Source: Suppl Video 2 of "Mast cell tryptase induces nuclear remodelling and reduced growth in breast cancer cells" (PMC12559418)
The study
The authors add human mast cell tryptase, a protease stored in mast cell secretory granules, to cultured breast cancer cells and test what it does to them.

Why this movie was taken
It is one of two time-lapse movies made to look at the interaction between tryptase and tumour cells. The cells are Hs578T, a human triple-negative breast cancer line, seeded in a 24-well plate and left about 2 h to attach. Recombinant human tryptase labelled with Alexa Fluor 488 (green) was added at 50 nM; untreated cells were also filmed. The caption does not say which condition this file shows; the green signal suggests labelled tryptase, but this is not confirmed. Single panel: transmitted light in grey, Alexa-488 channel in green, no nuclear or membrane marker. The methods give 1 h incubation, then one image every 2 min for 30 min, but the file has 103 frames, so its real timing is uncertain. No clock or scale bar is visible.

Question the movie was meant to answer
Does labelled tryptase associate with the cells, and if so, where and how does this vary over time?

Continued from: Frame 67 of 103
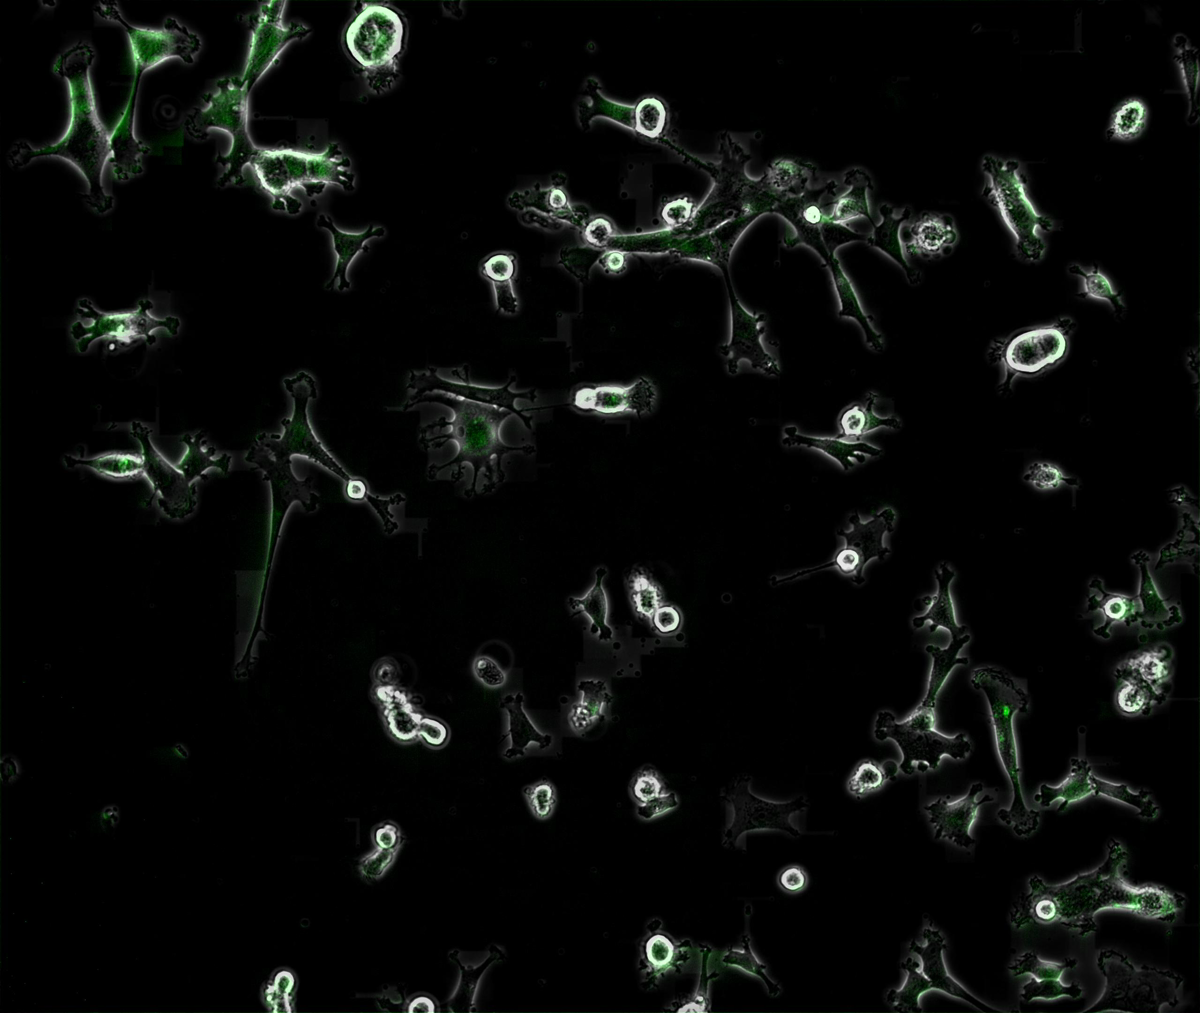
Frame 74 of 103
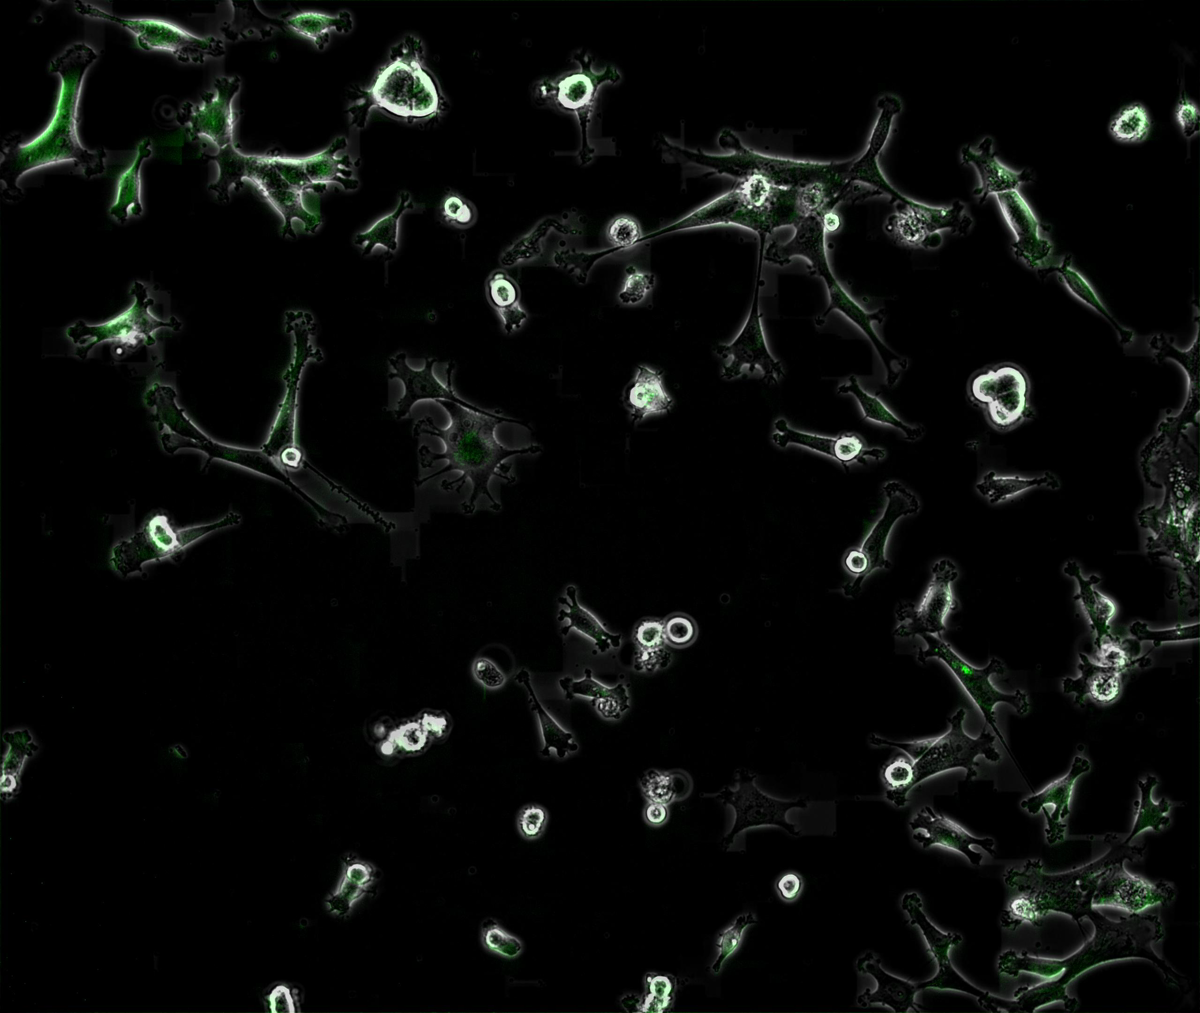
The most informative change is in the large right-hand oval I read as possibly mitotic. It alters its outline and footholds through frames 69–73, then resolves into three lobes at frame 74. Tripolar cytokinesis would fit a large, perhaps polyploid tumour cell, but large blebs or stacked cells remain possible until separate daughters appear.

Elsewhere, adhesion turnover continues. The long spindle left of centre withdraws its tail between frames 68 and 69, and the joined group becomes three-armed. Its bipolar neighbour, marked by the round cell riding on it, stays in the junction as the upper arm. The brighter multi-armed cell coming from the far left touches the group, then lets go and rounds by frame 74, so that contact was temporary. The chain's lower arm thins to a strand ending in an anchored fan, as a new upper arm grows. A lower-centre cell acquires a clear balloon by frame 70, another probable case of membrane injury.

If tryptase is present, signal stays strong in a flat far-left cell and central in the stellate cell. The bright lower-right spot again follows its re-orienting cell and now looks like a small cluster of puncta, as vesicles would, so uptake becomes more plausible but remains unproven.

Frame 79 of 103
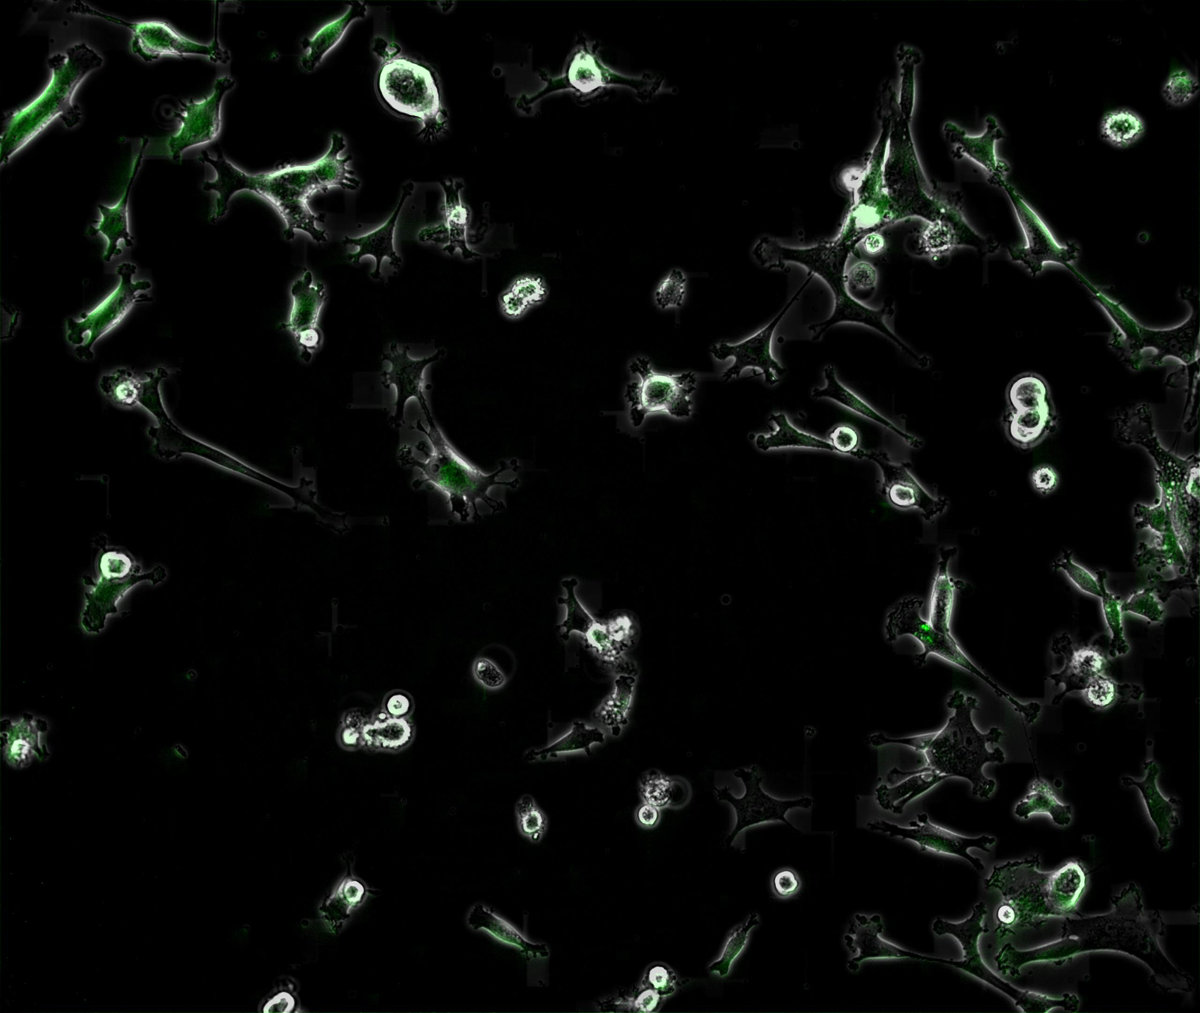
Recoil now dismantles the upper half of the central chain. Its upper-left arm withdraws by frame 78, while its left arm thins to a strand that is gone at frame 79, leaving a narrow, upright triangle. The round cell sitting on that strand vanishes from its place as a similar one appears beside the chain, so it was probably dragged in. Stored actomyosin tension and failing adhesions still explain this best; the lower fan stays anchored.

The three-lobed body becomes two joined lobes by frame 76 and stays so. This weakens my tripolar idea; two-way cytokinesis, stacking or blebbing remain possible. In the left-hand three-armed group, the upper arm, which is the bipolar neighbour, detaches between frames 77 and 78 and contracts upward with its round passenger, leaving the spindle behind. That contact therefore lasted more than ten frames before failing abruptly.

If tryptase is present, signal brightens in the chain's recoiled body and in the narrowing stellate cell, where thickening may contribute on top of the general rise. The bright lower-right spot still travels with its cell, now lying near a contact, without proving uptake.

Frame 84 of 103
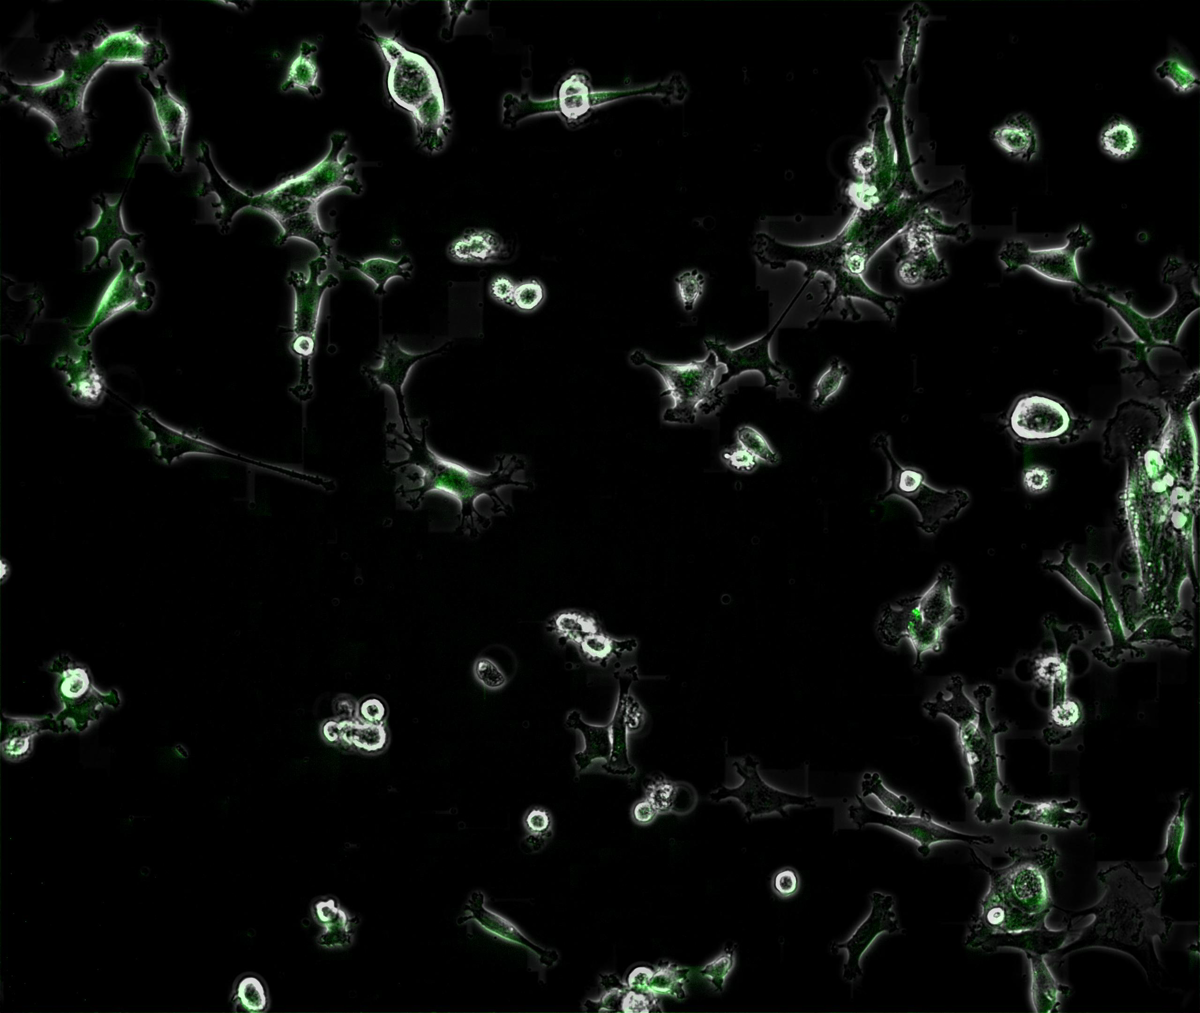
The large right-hand body now argues against completed division: its two lobes become three by frame 80, then merge into one smooth oval by frame 84. Large blebs being reabsorbed, driven by cortical contractility, would fit. A regressing cytokinetic furrow or shifting stacked cells remain possible, but no separate daughters emerge.

Adhesion failure continues nearby. Two elongated cells to its left shorten over frames 80–81 into compact bodies, one ragged, while a third keeps its flat footholds and the round cell it carries. Other cells gain ground: the central stellate-looking cell flattens and reaches its branched neighbour, and the large top cell tapers into two footholds again, so its second rounding did not lead to visible division.

If tryptase is present, the bright lower-right spot stays with its cell as its long tail recoils between frames 83 and 84, again supporting cell association. Granular signal accompanies the right-edge group as it thickens and bright round bodies gather on it; uptake, surface label and autofluorescence remain unresolved.

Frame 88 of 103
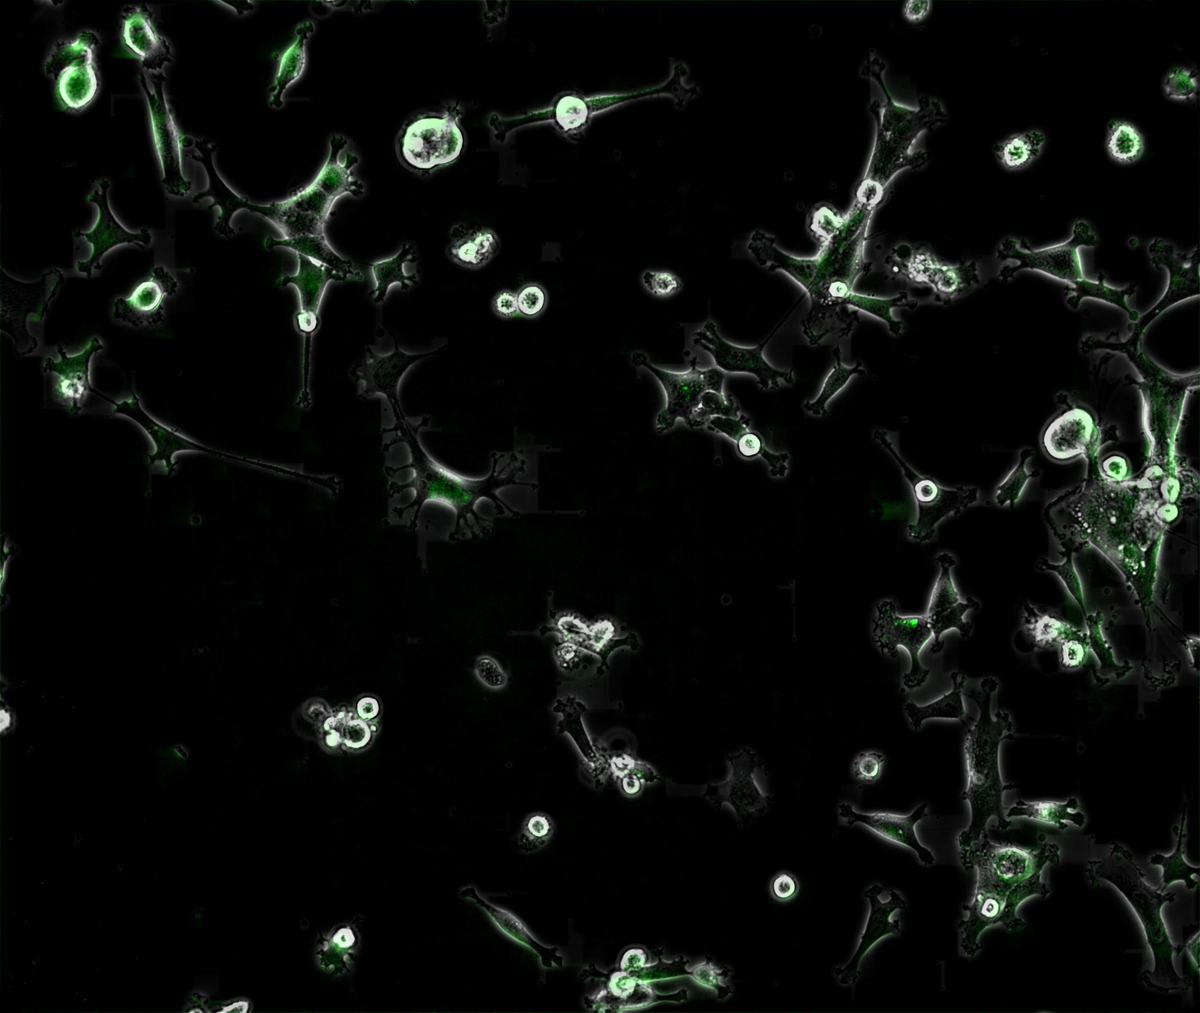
Adhesion loss dominates the upper-left cells while the right-edge group spreads. The arched upper-left cell material parts over frames 86–88 into two compact bodies, and the labelled cell below them rounds by frame 85. The large top cell draws in both footholds by frame 87, its third rounding, with patchy contents but no furrow.

At right, the large oval extends a foothold toward the edge group by frame 86 and touches it by frame 87. A granular, vesicle-rich cell fans out from that group, and a small round cell nearby flattens into a spindle, so protrusion still works. The ragged cell leaving the upper-right cluster at frame 85 stays ragged, consistent with injury.

If tryptase is present, signal brightens where the upper-left cells round, again suggesting concentration. The bright-spot cell and the thicker spindle that overlapped it now lie side by side, and the label stays with the flat one as a row of puncta rather than spreading to its neighbour. That pattern would fit vesicles near the cell centre, though surface aggregates are not excluded. The phase-bright granules of the right-edge cell carry little distinct signal, so they are weak evidence for uptake.

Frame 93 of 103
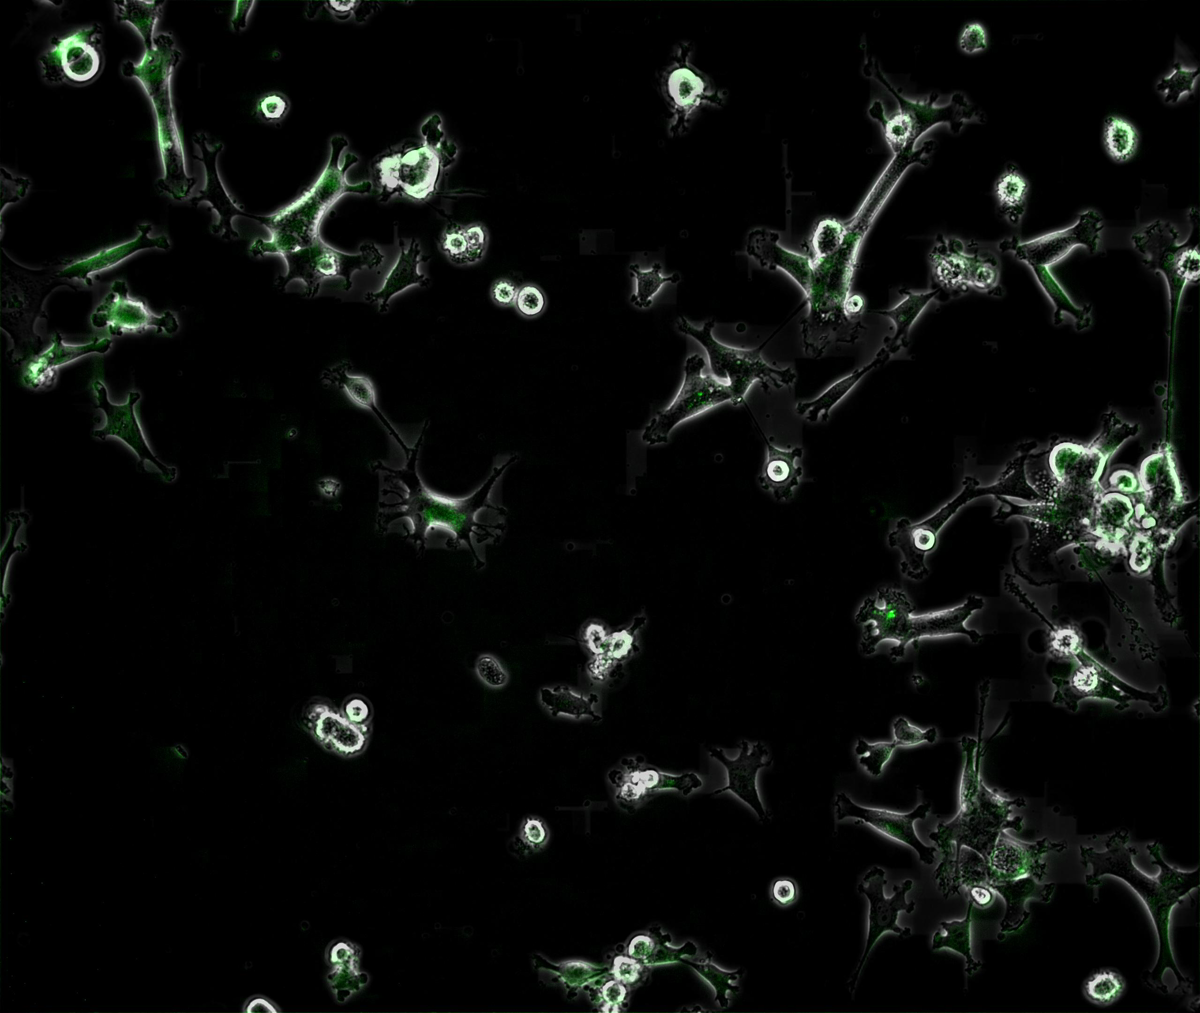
Stored tension now compacts the right-edge group. Its tall upper cell is drawn down into the cluster over frames 90–91, leaving a thin, taut strand to its upper foothold, while the granular fan narrows and rounded bodies pile up on it. Actomyosin pulling through cell contacts probably outcompetes adhesion here. Yet the cell carrying a round body elongates toward the group and, through a small neighbour, joins it by frame 92. The large oval stays on the cluster and becomes arched, with no daughters.

Elsewhere, the top bipolar cell collapses onto its round passenger between frames 89 and 90, and an upper-left spindle rounds by frame 91. The long left-hand tail snaps at frame 92; its far end stays anchored for a frame, then balls up at frame 93 as a small separate body, probably a detached fragment. The large top cell turns lobed by frames 91–92 with a bright sphere inside its outline, so stacked or engulfed cells fit as well as blebbing.

If tryptase is present, the bright spot stays within the same cell's outline as it broadens and becomes knobbly. Signal also looks stronger in the shortened left-hand cell, consistent with concentration. Neither proves uptake.

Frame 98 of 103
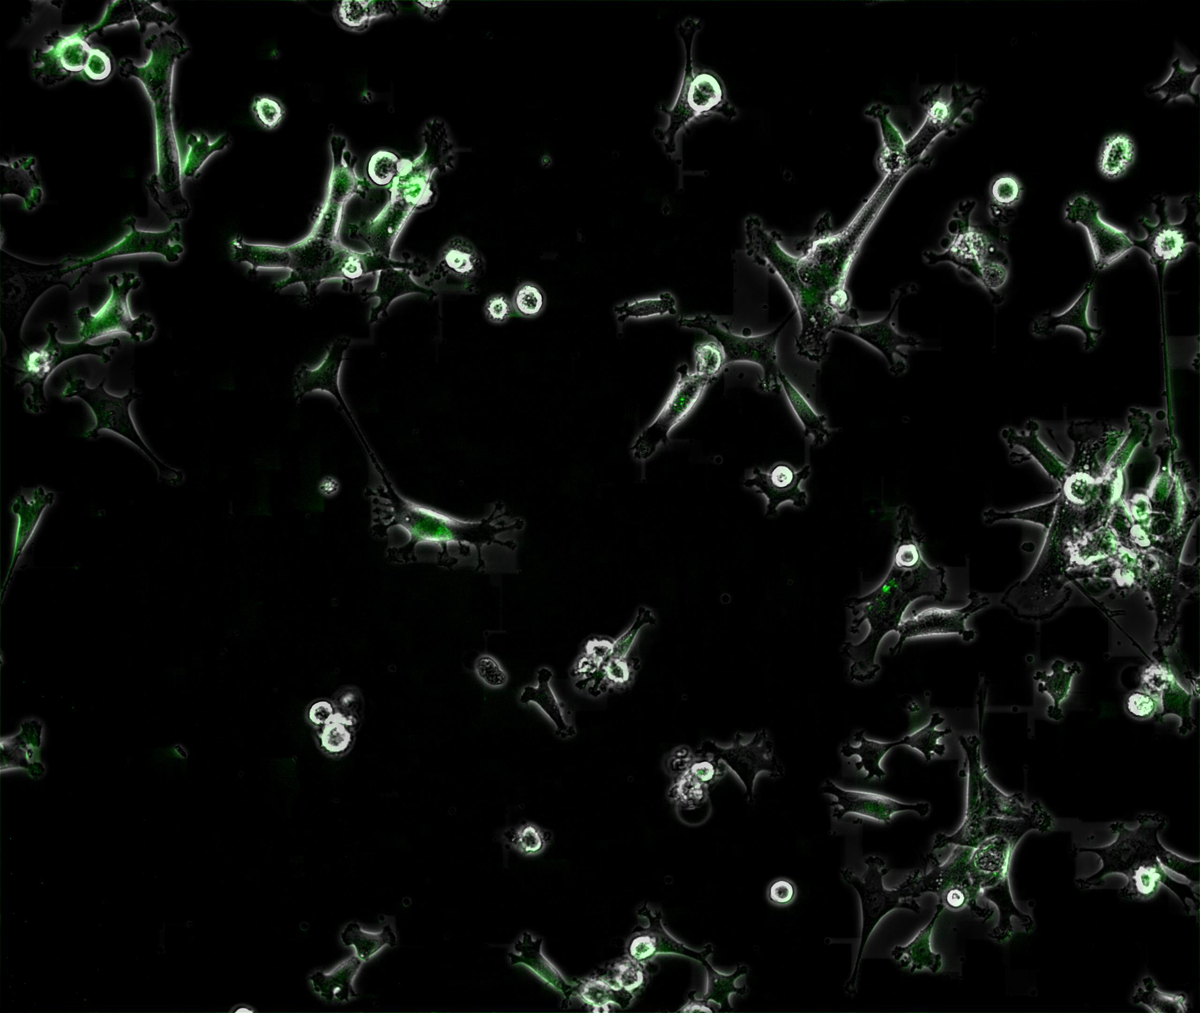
Round cells resolve in this interval, giving the clearest division candidate so far. At far upper left, one large round body turns knobbly at frame 95 and is a touching pair of similar, smaller spheres from frame 96 onward. Each sphere is about four-fifths of the parent's diameter, so the pair roughly conserves its volume, which cytokinesis after mitotic rounding predicts. A thin line crosses the round body beforehand, but a similar line still crosses one sphere at frame 96, so it is more likely the edge of adjoining flat cell material than a metaphase plate. The lobed cell nearby turns ragged at frame 95, then becomes a spread, elongated cell carrying round bodies by frames 96–97. My blebbing reading weakens; stacked cells, or release of engulfed ones, fit better.

Adhesion turnover continues. The passenger-bearing cell loses the right-edge group by frame 94, compacts, then re-extends the opposite way to meet the bright-spot cell by frame 97. The group itself pushes out radial arms, so its compaction was reversible. The injured lower-centre clump shows a clear balloon again from frame 94.

If tryptase is present, the bright spot stays within its cell's outline through this contact, with no visible transfer; uptake remains unproven.

